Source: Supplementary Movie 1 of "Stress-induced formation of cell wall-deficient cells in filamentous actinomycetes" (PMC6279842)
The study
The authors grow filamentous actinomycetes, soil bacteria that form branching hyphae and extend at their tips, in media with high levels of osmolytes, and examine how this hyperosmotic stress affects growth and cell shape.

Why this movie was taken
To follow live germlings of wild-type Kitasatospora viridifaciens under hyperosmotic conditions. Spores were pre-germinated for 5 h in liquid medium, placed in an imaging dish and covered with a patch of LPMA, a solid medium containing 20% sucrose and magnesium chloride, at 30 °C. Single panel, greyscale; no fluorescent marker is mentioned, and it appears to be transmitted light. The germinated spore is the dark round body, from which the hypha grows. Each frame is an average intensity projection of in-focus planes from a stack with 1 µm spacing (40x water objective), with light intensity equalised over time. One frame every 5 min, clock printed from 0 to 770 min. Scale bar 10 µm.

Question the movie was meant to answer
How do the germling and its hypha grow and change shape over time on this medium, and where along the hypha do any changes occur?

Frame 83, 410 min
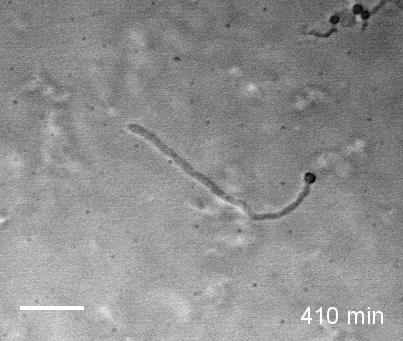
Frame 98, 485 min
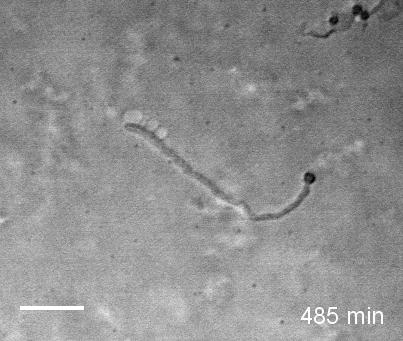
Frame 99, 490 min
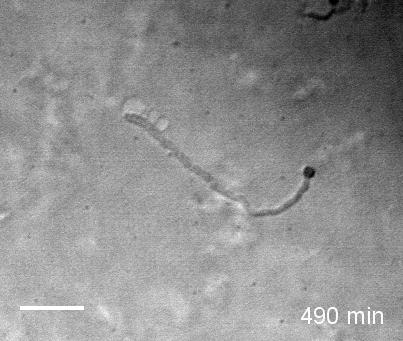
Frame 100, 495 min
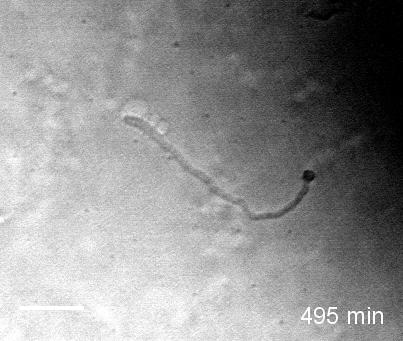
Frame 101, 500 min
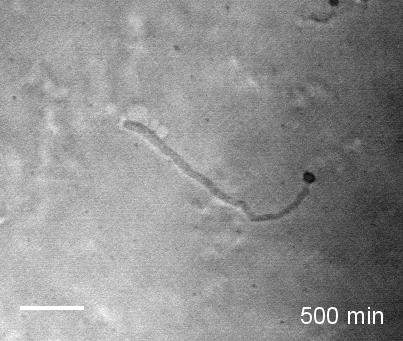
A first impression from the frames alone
Tip extension arrests abruptly about 25-30 min before any extrusion is visible. Seen: the apex advances at 9-10 µm per hour until about 395 min, then gains about 0.5 µm by 410 min. Bodies show only at 420-425 min. The stop comes at peak speed, hours after the osmotic shift, so it is not an immediate turgor loss. Inference: polar wall synthesis stalls first and continuing hydrolysis or membrane production then opens the wall. The order argues against extrusion causing the arrest by draining the tip.

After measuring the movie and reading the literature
Hyphal tip stops before wall-less cells appear
In one filmed bacterial filament in sugary medium, the growing tip stops about 20-25 minutes before wall-less cells can be seen coming out near it; the authors already report this order, and three other tips in their second movie show no measurable pause.

Two limits come first. Nothing in these unlabelled movies tests the proposed mechanism, and the one available repeat test went against a general rule: the pause is seen in 1 of 4 timed tips.

The pause itself is real in the Movie 1 hypha. After drift correction, the tip speeds up from 8.4 to 10.6 µm per hour and then stops, with a fitted break at 399 min (398-400). Speed at 405-435 min is 0.0 ± 0.15 µm per hour. The tip does not simply leave focus: its end becomes darker, sharp and round.

When do bodies appear? Flank brightness drifts up before the stop and steps at 410 min, but the opposite flank does too, so this is not specific to extrusion. Body signal separates from the control at 425 min, and straightened frames show first faint spots at 420. The lag is 20-25 min, slightly shorter than claimed. About three bodies lie on one flank of the last 5 µm, wall made in roughly the last half hour of growth, if the flank does not slide.

Is a pause a necessary step? In Movie 2 none of three timed tips shows one. The leading tip accelerates from 4.6 to 8.3 µm per hour, is still extending at 255 min and carries a body about 2 µm wide at 265. The left branch advances until 430 min and bears a body at 435; a speck in its path makes it a weaker case. The second germ tube advances until 390 min and bears a body at 395. A right branch could not be scored. At 5 min sampling, arrest and extrusion are simultaneous in these tips, and their order is unresolved.

So the order in Movie 1 argues against a visible extrusion draining that tip. It does not exclude a small, pale or out-of-focus opening at about 400 min. Stalled wall synthesis with continuing hydrolysis or membrane production is reasonable but untested.

The main point is not new. The paper says tip extension arrested at 400 min, that S-cells became visible shortly thereafter, and that S-cells are produced after apical growth was arrested. Fig. 4a prints 400 and 425 min, with arrows only on the second. The movie description says only that extrusion coincides with arrest. The Discussion suggests an imbalance of wall synthesis and turnover.

What remains is modest: a measured break and lag in one hypha, and the caution that three tips in the authors' own second movie show no resolvable pause. Faster imaging of many marked tips would decide whether the order is fixed.

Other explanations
1. Extrusion begins at about 400 min, too small, pale or out of focus to see, and itself causes the stop. For: low-contrast bodies, average projection of 1 µm planes, slow rise of flank signal, and 3 of 3 Movie 2 tips stop within 5-10 min of a body appearing. Against: no excess over the control flank at 400-405 min; hypha sharper after the stop. About 0.4.

2. The tip leaves the focal plane and keeps growing. For: tip faint at 375-390 min and bending just before the stop. Against: the end becomes dark and sharply rounded at 400-410 and stays so. About 0.05.

3. Mechanical obstruction in the agar. For: the path bends at 385-395 min. Against: no visible obstacle. About 0.15.

4. Drift or tracker failure. Against: the same tracker follows about 10 µm/h just before, residual 0.05-0.12 µm. Under 0.02.

5. Immediate turgor loss on upshift. Against: stop comes about 400 min after filming starts, at peak speed. Under 0.05.

Rivals 1 and 3 are not exclusive of a wall defect.

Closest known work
PMC6279842 (opened; the source paper) is the nearest: same hypha, order, times and proposed type of mechanism. Left as new: only the measured break and lag, and the absence of a resolvable lag in 3 of 3 timed Movie 2 tips.

Reference 24 of the source (known only through the source text; not found in searches 15, 20, 25, 32): tip arrest after osmotic upshift, then subapical branching. Here the arrest comes hours later.

PMC13238533 (opened, keyword passages only): S-cells and a few L-forms of Streptomyces coelicolor under 0.64 M sucrose; no match for tip, arrest, time-lapse or extru.

PMC12585849 (opened, keyword passages only): DivIVA domains in K. viridifaciens L-forms; only reference-list matches, no extrusion timing.

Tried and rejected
The flank brightness rise at 375-410 min looked like early extrusion, but the opposite and mid-hypha flanks rise too. Body signal fell back to control level at 465-470 and 490-495 min although bodies were still visible, so the fixed mask is unreliable later, when bodies move and light changes. Tip positions at 500-530 and after 565 min contain tracker jumps and were not used. Automatic branch tracing in Movie 2 failed, as did threshold tracing of the second germ tube at several frames; kymographs and single frames were used instead. In Movie 2 a dark speck lies in the left branch's path, so contact may affect that tip. The germlings at the top right of Movie 1 are too blurred and cropped to time.

